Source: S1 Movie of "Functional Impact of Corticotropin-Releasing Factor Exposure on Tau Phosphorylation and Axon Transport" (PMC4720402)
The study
The authors culture hippocampal neurons from E18.5 C57BL/6J mouse embryos, treat them with the stress peptide CRF or vehicle, and examine tau phosphorylation and the movement of cargoes in axons.

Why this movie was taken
It is the vehicle control (no CRF), to be compared with a movie of CRF-treated neurons. Neurons grow in microfluidic chambers that separate axons from cell bodies. The growth factor BDNF, coupled to quantum dots (QD655), was added to the distal axons 45 min before live imaging, so the fluorescent signal reports labelled BDNF. Single panel, inverted epifluorescence microscope, 100x oil objective, 37°C. The display is in false colour, apparently blue for low and red to yellow-white for high signal (no key is given). The printed clock runs from 00:00 to 01:59, apparently min:s, with about 120 distinct frames, so about 1 s apart; the methods state 2 frames/s for time-lapse series in general. Scale bar 10 µm. Which side the cell body lies on is not stated.

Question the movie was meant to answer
How does QD-labelled BDNF behave in axons without CRF: does it move, in which direction, how far and how fast?

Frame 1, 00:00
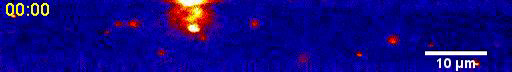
These are hippocampal axons, fluidically separated from their cell bodies and fed BDNF carried on quantum dots at their distal ends. BDNF is known to bind TrkB (and p75NTR) on the axon surface. The receptor complex is internalised, and some of it enters signalling endosomes that dynein hauls along microtubules toward the soma, where the signal supports survival and gene expression. Axonal microtubules point their plus ends outward, so dynein drives retrograde travel while kinesins can pull the other way. Tau binds these tracks, and its phosphorylation can alter that binding, which is why CRF might affect transport. This vehicle control sets the baseline.

After 45 min of loading, BDNF is already present as roughly ten separate puncta spread over about 80 µm, as expected if it is packaged in individual endosomes, although surface-bound or substrate-stuck dots would look alike. Only the cargo is labelled, so axon paths must be inferred from motion. One intense accumulation, several micrometres across, far outshines the rest; it could be endosomes pooled in a varicosity or simply aggregated quantum dots. A single frame cannot tell moving from paused cargo, and with the soma side unstated, direction along the axon will not by itself identify retrograde transport.

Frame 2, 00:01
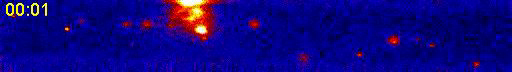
Motors are probably already hauling some BDNF along the axon while the rest stays parked. Two neighbouring puncta on one line have both advanced toward the intense accumulation, by about 1.4 and 2.1 µm in roughly 1 s if I have matched them correctly. The brightest knot at the edge of that accumulation shifted about 1 µm the same way, while at least five puncta beyond it held position, so this is not stage drift. Steps this long in one direction are too large for an endosome diffusing in crowded axoplasm and fit microtubule motors. BDNF endosomes elsewhere travel at around 1 µm/s, mostly by dynein, so this is probably retrograde, though one interval cannot prove it.

The rest of the accumulation held still while the knot moved, so the knot is probably a separate cargo at its edge and says little about whether the accumulation is inert. A few dim puncta vanished and others appeared on the opposite side of the pair; quantum-dot blinking or focus could explain this, so I do not count it as transport.

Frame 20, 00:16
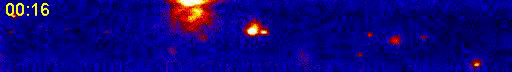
Motors haul several BDNF cargoes along the axons, all the same way but at their own paces, as expected for separate endosomes that each recruit motors. The brightest knot leaves the large accumulation and covers about 8 µm in 15 s (roughly 0.55 µm/s), nearly halting between about 00:05 and 00:10 before continuing. The leading member of the earlier pair reaches the accumulation at 1-2 µm/s, slows to about 0.7 µm/s alongside it, then speeds up and overtakes the knot by 00:16, averaging about 1.2 µm/s. Its partner lags behind after a pause. On the far side another punctum runs at about 1.1 µm/s and leaves the field by 00:14. Between them a small punctum lights up at 00:10, creeps, then runs at about 2.2 µm/s from 00:12, fast but plausible for dynein. No clear reversals appear, consistent with dynein-driven retrograde transport, though still unproven.

The accumulation otherwise stays put, and other puncta remain parked. Some switch off and on in place, probably because they carry few quantum dots; the knot's steady brightness suggests many.

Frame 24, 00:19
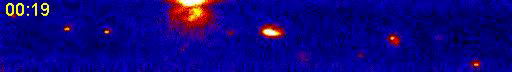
Motors carry the brightest BDNF cargo onward in its earlier direction, about 3 µm in 3 s. That is roughly 1 µm/s, faster than its average so far and still consistent with dynein. A smaller punctum just ahead advances with it. The two are resolved until 00:17, merge optically at 00:18, then stretch out along the axon at 00:19. They may be separate endosomes on adjacent tracks or linked ones; overlap at this resolution does not show fusion.

As the brightest cargo passes the punctum parked just beyond the accumulation, that punctum disappears from its site between 00:16 and 00:18, after steady signal until then. It may have been dislodged and set off alongside, although a coincidental blink-off would look the same.

Farther along, the fast runner covers about 2 µm, then 1 µm, then almost nothing as it reaches a parked punctum. It has probably paused there, perhaps because its motors detached or the site is crowded, though it could also be passing on a separate axon. A faint punctum also leaves the accumulation in the usual direction at about 2 µm/s.

On the opposite side of the accumulation, two puncta switch on at 00:17 and stay put. Quantum-dot blinking explains them better than arriving cargo.

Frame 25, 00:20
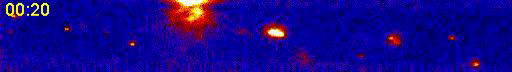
Motors keep moving the brightest BDNF cargo the same way, but more slowly: about 0.6-0.7 µm in this second, against roughly 1 µm/s just before. It is still stretched along the axon, so the two puncta that overlapped at 00:18 have not visibly separated. That fits linked endosomes or a shared pace, but one second cannot decide. The faint punctum leaving the accumulation seems to advance about 2 µm the same way, though it is barely above background.

The small punctum that reached a parked one is still beside it, supporting a pause over a pass on a separate axon. Beyond them, a dim punctum that held its place until 00:18 has moved about 2.4 µm and now 2.1 µm more in successive seconds along one line. Two like steps favour a fast run after a pause over unrelated blinking dots, although so dim a spot leaves some doubt.

On the opposite side of the accumulation, one of the two stationary puncta fades while another appears over 4 µm away and off its line. A single endosome would need 4-5 µm/s, well above usual dynein speeds, and the second site has blinked before, so two blinking dots are likelier.

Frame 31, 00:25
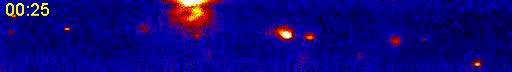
Two BDNF cargoes that overlapped now travel separately, which argues against the lasting linkage or shared pace I considered earlier. The smaller one emerges ahead at 00:22 and runs on at about 0.9 µm/s, while the brightest slows to roughly 0.3-0.4 µm/s. The gap between them roughly doubles to almost 4 µm. Each probably has its own motor team; more load, fewer engaged motors or a local obstacle could slow the brighter cargo. A faint tail behind it may be the dim follower catching up.

Farther along, the small punctum beside the parked one edges past it by 00:22, then resumes, covering about 1.5 and then 2.5 µm in successive seconds while fading. That supports a pause of a few seconds, probably at a site where motors disengage or tracks are crowded, rather than capture.

On the other side of the accumulation, a dim punctum advances steadily toward it at about 2 µm/s, the same direction as the rest. This is fast but plausible for dynein. Nearby stationary dots still flicker, probably from blinking.

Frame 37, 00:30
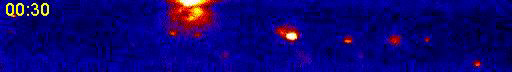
Motors now carry these BDNF cargoes at very different paces. The small punctum ahead of the brightest one covers about 6 µm in 5 s (roughly 1.2 µm/s), peaking near 00:27 before slowing. The brightest gains only about 1 µm, almost stalling from 00:26 to 00:28 before creeping on, and the gap between them reaches about 9 µm. Its dim tail persists, so a follower may have joined it and stopped there too. A shared obstacle or locally disengaged motors would fit, although the small punctum passed this stretch freely, so a complete blockage is unlikely.

On the other side of the accumulation, the dim punctum nears its edge at about 0.9 µm/s with a brief slowdown, so the earlier 2 µm/s was not sustained. Farther along, the punctum that had left its parked neighbour advances slightly, then stops from 00:26. It probably alternates runs and pauses, as motor-driven endosomes often do. No clear reversal appears, and stationary dots still blink in place.

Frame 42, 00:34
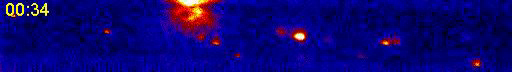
Two more BDNF cargoes meet slower or parked neighbours, and at least one gets past, so this stretch of axon is still passable. The dim punctum that had reached the edge of the accumulation runs along it at about 1.5 µm/s and overlaps a nearly stationary punctum at 00:33. By 00:34 one punctum is about 2 µm ahead and another remains behind. The steady pace suggests the runner passed, perhaps on another microtubule or axon, although they could have swapped roles.

The small punctum ahead of the brightest keeps running at about 1.5 µm/s, and by 00:34 it nearly touches a parked one. The brightest moves about 0.7 µm in the first second, then slows to 0.1-0.3 µm/s. Its tail resolves into a separate punctum that stays behind, so they are not firmly linked as I suggested.

Farther along, the paused punctum restarts by about 1 µm at 00:32, then disappears, either by blinking or by leaving focus. Two dots on the accumulation's other side switch on without moving, probably blinking.

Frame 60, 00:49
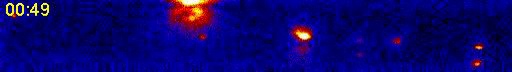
Motors carry the small BDNF punctum through a pause and past its parked neighbour. It moves past by 00:37, almost stops until 00:39, then runs another 12 µm or so by 00:49, starting near 1.7 µm/s and settling around 1 µm/s. The neighbour is left in place, so this contact was not lasting capture. It ends alongside another parked punctum, offset by nearly 3 µm and probably on a different path.

The brightest cargo gains just under 1 µm by 00:37, then stalls, with a backward shift too small to call a reversal. Its follower waits about 4 µm behind, then closes most of the gap between 00:42 and 00:44 and stays overlapping. Both have now halted near this site, which fits a local obstacle or disengaged motors; fusion cannot be resolved.

The runner that passed the accumulation carries on at about 1.6 µm/s, pauses from about 00:38 to 00:41, then runs at up to 2.3 µm/s and halts beside the brightest by 00:46; it dims at the pause, so the match across it is tentative. Two more dim cargoes run the same way at just over 1 µm/s: one stops short of the parked neighbour by 00:38, and one leaves the field after 00:41. Dots on the accumulation's other side switch off in place, again probably blinking.

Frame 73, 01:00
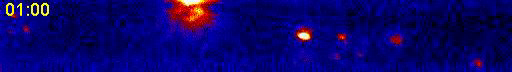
Motors carry the small leading BDNF punctum out of view, at about 1.6 µm/s to 00:51 and then roughly 1.1 µm/s as it reaches the edge at 00:53. Its offset neighbour stays parked, supporting separate paths.

At the brightest cargo's stall site, a small punctum emerges ahead by 00:55, runs at about 1.3 µm/s, then nearly pauses from 00:57. It is probably the follower that had overlapped the brightest, so that overlap was not fusion. The brightest makes no net progress, which points to its own motors or load rather than a complete block.

Beside it, the dim punctum waits from 00:51 to 00:55, then moves on at about 0.7-1.1 µm/s along an offset path, probably another axon. On the accumulation's far side, a new cargo seems to enter and creep before running the same way, so the direction still holds. Other dots appear or fade in place, as blinking would produce.

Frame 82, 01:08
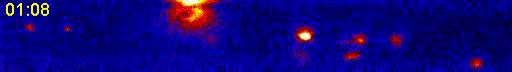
Most BDNF cargoes here now creep or pause, probably because their motors engage only intermittently or meet local obstacles. The small punctum ahead of the brightest cargo leaves its near-pause and advances about 3 µm in 8 s (roughly 0.4 µm/s). It is fastest between 01:05 and 01:07, although a faint punctum close ahead of it could have swapped places with it by blinking. On the offset path, the dim punctum runs at nearly 1 µm/s to 01:02, halts about 2 µm behind a stationary dot until 01:07, then restarts by under 1 µm.

The brightest cargo slips back about half a micrometre at 01:05 and recovers by 01:08. Opposing motors could do this, but so could jitter; net transport remains stalled while parked puncta hold position.

On the accumulation's other side, a punctum advances just over 1 µm, then backs up about 0.8 µm, a possible short reversal, though blinking neighbours could mimic it. Another punctum appears farther along at 01:07 and stays put, probably by blinking. A faint spot emerging beside the accumulation barely moves.

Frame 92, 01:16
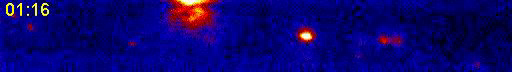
Motors restart two of the slower BDNF cargoes, so their earlier halts were pauses rather than capture. On the offset path, the punctum reaches the stationary dot by 01:09 and clears it by 01:10, leaving it in place. It covers roughly 5 µm by 01:12 at about 1.3 µm/s, then nearly halts and fades from view. The punctum ahead of the brightest cargo creeps under 2 µm to 01:12, pauses until 01:14, then gains about 2.5 µm to end just behind its parked neighbour. Motors probably detach and re-engage intermittently. The brightest cargo remains stalled.

A faint punctum between these two backs up about 1.3 µm from 01:10 to 01:12, and a spot 2.7 µm farther back at 01:13 may be the same one before it is lost. This is a possible short reversal, perhaps by kinesin if the usual run is retrograde, but it is dim.

On the accumulation's other side, two sites about 4 µm apart light up alternately and sometimes together, so these are blinking stationary dots rather than one cargo shuttling. The possible reversal noted there now looks more like confined wobble: a nearby punctum slips back slightly and returns by 01:16, with no net transport. Two parked dots well beyond the brightest cargo also dim in place by 01:16, from blinking or focus.

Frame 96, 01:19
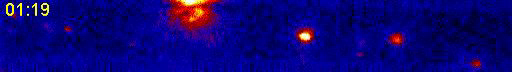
Motors bring the punctum ahead of the brightest cargo up to its parked neighbour. They are separate spots about 2 µm apart at 01:16, an elongated blend at 01:17, and a single round spot by 01:18 that stays put to 01:19. The approach, in the usual direction at roughly 1 µm/s, fits another short motor run. Whether it has paused there or is captured is open; earlier contacts at parked puncta ended in passing, and optical overlap does not show fusion. The brightest cargo remains stalled.

On the accumulation's other side, the wobbling punctum advances about 1.5 µm by 01:17, hardly moves, then gains about 1 µm more by 01:19 while dimming. Its motors have probably engaged at last; no dot had lit at these positions before, so blinking is a weaker explanation. About 4 µm ahead, another dot reappears without moving, and a third nearer the accumulation fades and weakly returns. The two dots that dimmed beyond the brightest cargo regain signal in place, supporting blinking or focus over loss of cargo.

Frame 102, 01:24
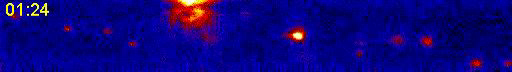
Motors pull the small leading BDNF punctum away from its parked neighbour, so that overlap was a pause of about 2 s, not fusion or lasting capture. The blend stretches along the axon from 01:20, and two spots are resolved by 01:22. The runner ends about 4.5 µm ahead, averaging nearly 1 µm/s, while the neighbour stays put, dimmer without the runner's added signal.

The brightest cargo now slips backward about 1.3 µm between 01:20 and 01:24 (roughly 0.3 µm/s) while parked puncta hold still. This is the clearest reversal so far, so strictly one-way movement no longer holds. If its usual run is retrograde, kinesin may be winning against dynein, though recoil of a stretched tether or tangled axon could do the same. On a separate path beyond the accumulation, a small punctum lights up by 01:23 and shifts slightly back toward it.

On the accumulation's other side, a faint punctum advances at about 1-1.5 µm/s, overlaps a parked one by 01:22 and seems to edge past it at 01:23. A dot about 5 µm farther on at 01:24 sits at a site that has blinked throughout, so it is unlikely to be that runner.

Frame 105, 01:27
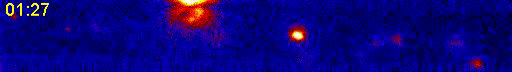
Motors speed up the small leading BDNF punctum after its pause, so the stop beside its parked neighbour did not leave it with a lasting slowdown. It covers about 4.5 µm in 3 s, at roughly 1.2 µm/s and then 1.7 µm/s, while dimming. The neighbour stays put. A much fainter punctum behind that neighbour advances about 2.5 µm (around 0.8 µm/s) the same way, and another beside the accumulation gains just over 1 µm before fading.

The brightest cargo stops slipping backward and holds position, so its reversal was brief. It could reflect balanced opposing motors or a tether at rest. Its tail also disappears, perhaps because a companion blinked off or came to overlap it.

The dim punctum on the separate path beyond the accumulation keeps backing toward it, by about 1.8 µm to 01:26 (roughly 0.9 µm/s), then vanishes. Successive steps one way since 01:23 favour a real, oppositely directed cargo, perhaps kinesin-driven if the usual run is retrograde, though it is dim. On the other side, several stationary dots fade in place, which fits blinking or focus rather than departure.

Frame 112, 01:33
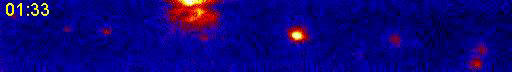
Motors move BDNF cargo against the usual direction beside the accumulation, while the main runner slows. A small punctum there backs up about 2 µm between 01:27 and 01:33 (roughly 0.4 µm/s), dropping out at 01:32 and reappearing farther along the same path. Its stepwise progress while parked puncta hold still makes blinking or drift less likely. If the usual run is retrograde, kinesin could be pulling here, though tether recoil remains possible. On the separate path where a dim cargo backed up earlier, another does much the same: it jumps about 3 µm at 01:29, waits, and is about 2 µm nearer, at the accumulation's edge, by 01:32.

The leading runner covers about 3.4 µm by 01:30 (1.1 µm/s), then creeps at about 0.2-0.3 µm/s beside the offset parked punctum. An earlier runner passed this site, so local motor disengagement is likelier than a block.

The faint follower overlaps its parked neighbour by 01:30; fusion cannot be resolved. The brightest cargo stays stalled. On the accumulation's other side, two dots switch on in place, again probably blinking.

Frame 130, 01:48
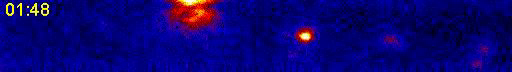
Motors probably re-engage on the brightest BDNF cargo, which has been stalled or slipping backward since about 00:37. It holds position to 01:40, then advances about 1.4 µm in the usual direction by 01:48, averaging under 0.2 µm/s. This roughly recovers the earlier backward slip. Nearby parked puncta do not shift with it, so drift is unlikely. Such slow progress is far below the small cargoes' 1 µm/s and fits motors working against a load or tether, though elastic relaxation could also contribute. A faint spot remains behind as it moves off.

Farther along, where a faint follower had overlapped its parked neighbour, the blend's centre settles about 0.8 µm back at 01:37 and a dim spot later shows ahead. The two cargoes probably lie slightly apart, with one dimming, rather than fused.

The small punctum that had backed up beside the accumulation stops by about 01:35 and fades intermittently, so its reverse run was short. At the far end, both neighbouring puncta barely move; if one is the former leading runner, its pause now exceeds 15 s. On the offset path, a very dim spot advances about 2 µm between 01:45 and 01:48.

On the accumulation's other side, two stationary dots dim, recover and disappear together, so a local focus change is as likely as independent blinking.

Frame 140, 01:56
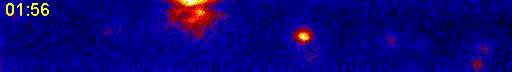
The brightest BDNF cargo stalls again, so any motor re-engagement before 01:48 was not sustained. It wobbles within about half a micrometre, slipping back slightly to 01:50, forward to 01:54 and back by 01:56, with no net gain. This confined motion weakens my reading of the earlier advance as a resumed run and fits a tethered cargo, or opposing motors in near balance, at least as well.

On the offset path beside it, motors probably carry the very dim punctum past in the usual direction. It covers nearly 3 µm in 8 s, fastest between 01:50 and 01:52 (about 0.7 µm/s), then slows as its signal weakens. It passes while the brightest stays put, supporting a separate axon or track.

Both puncta at the far end remain parked. On the accumulation's other side, a dot switches on by 01:52 and fades in place, as blinking would produce. The accumulation's edge flickers, but no cargo clearly leaves.

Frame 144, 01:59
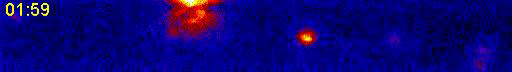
The brightest BDNF cargo edges forward about half a micrometre by 01:59, mostly between 01:57 and 01:58. This is hardly more than its recent wobble, so a tether or nearly balanced motors still explain it as well as a resumed run. A faint spot on the accumulation's other side may advance about 1.5 µm toward it in one second, but it is then lost. The dim punctum on the offset path also fades from view.

At 01:59 several parked dots dim or vanish together on both sides of the accumulation while the brightest cargo also weakens, so a shared focus change is likelier than cargo leaving.

Across the two minutes, this control shows small BDNF endosomes making intermittent runs, mostly at 1-1.5 µm/s with a few near 2 µm/s, and mostly one way. That fits dynein-driven retrograde transport, although the soma side remains unstated. Pauses are common, reversals are fewer, short and mostly dim, and much of the label stays parked. Any effect of CRF needs the treated movie.

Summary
BDNF added to distal axons probably enters with its receptors and is hauled in endosomes by microtubule motors; receptors, tracks and motors are unlabelled here. From 00:00 to 00:25 the brightest cargo leaves the large accumulation and travels about 14 µm (0.6 µm/s on average), nearly halting at 00:05-00:10. It stalls from about 00:37, slips back about 1.3 µm at 01:20-01:24, and by 01:48 has recovered roughly that distance. By 01:59 its net gain is only about 18 µm.

Smaller cargoes run the same way, mostly at 1-1.5 µm/s with a few stretches above 2 µm/s, pause for seconds, and restart. One pulls ahead of the brightest from 00:22 and leaves view at 00:53. Another passes the stall site by 00:55, pauses beside a parked punctum at about 01:18, and moves on by 01:22. A small punctum backs up about 2 µm at 01:27-01:33, and dim spots on a separate path back toward the accumulation at 01:23-01:32. The accumulation and several puncta stay parked throughout, and many dots blink. Late on, movement is sparse; shared dimming at 01:59 is probably focus.

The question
The movie answers this partly. Without CRF, some BDNF clearly moves, mostly in one direction along the axons. Small cargoes run about 5-20 µm between pauses, usually at 1-1.5 µm/s, and the brightest averages only about 0.15 µm/s over two minutes. The clearest evidence is the brightest cargo's displacement between 00:00 and 00:25, the small runner at 00:22-00:53, and the restart at 01:20-01:27. Reversals are fewer, short and mostly dim (the brightest at 01:20-01:24; small cargoes near the accumulation at 01:23-01:33; possibly one at 01:10-01:13).

Direction and speed fit dynein-driven retrograde transport: in sensory axons, quantum-dot BDNF fed to distal ends ran at about 1.5 µm/s between pauses of seconds and rarely reversed [PMC9008462]. The soma side is still unstated here. Blinking and roughly 1 s sampling make dim tracks uncertain, and the movie cannot show CRF's effect.

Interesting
1. The brightest cargo stalls while smaller ones pass, then slips back and recovers. Opposing dynein and kinesin, or an elastic tether, could do this. I am confident of the stall, but not of its cause. Faster tracking with microtubules labelled, plus acute dynein or kinesin inhibition, could separate these.

2. The cargo with most label moves slowest overall among those that run. Larger or multi-endosome cargo might meet more drag or obstacles. Confidence is low: it is one cargo, it reached about 1 µm/s at 00:19, and brightness counts quantum dots, not size. Many tracks relating intensity to speed, with correlative electron microscopy, would test it.

3. Small cargoes pause beside parked puncta, then leave them in place (about 00:20, 00:37, 01:18). These could be shared sites of crowding, tau-rich microtubule or motor detachment. The pauses are fairly clear, but chance or separate axons could explain some. One parked punctum instead vanished for good as the brightest cargo passed it at 00:16-00:18, so it may have been dislodged, or simply gone dark. Mapping pauses against labelled tau, microtubule ends and stationary organelles, compared with randomised positions, would test this; acid washing would show whether the parked dots are on the surface.

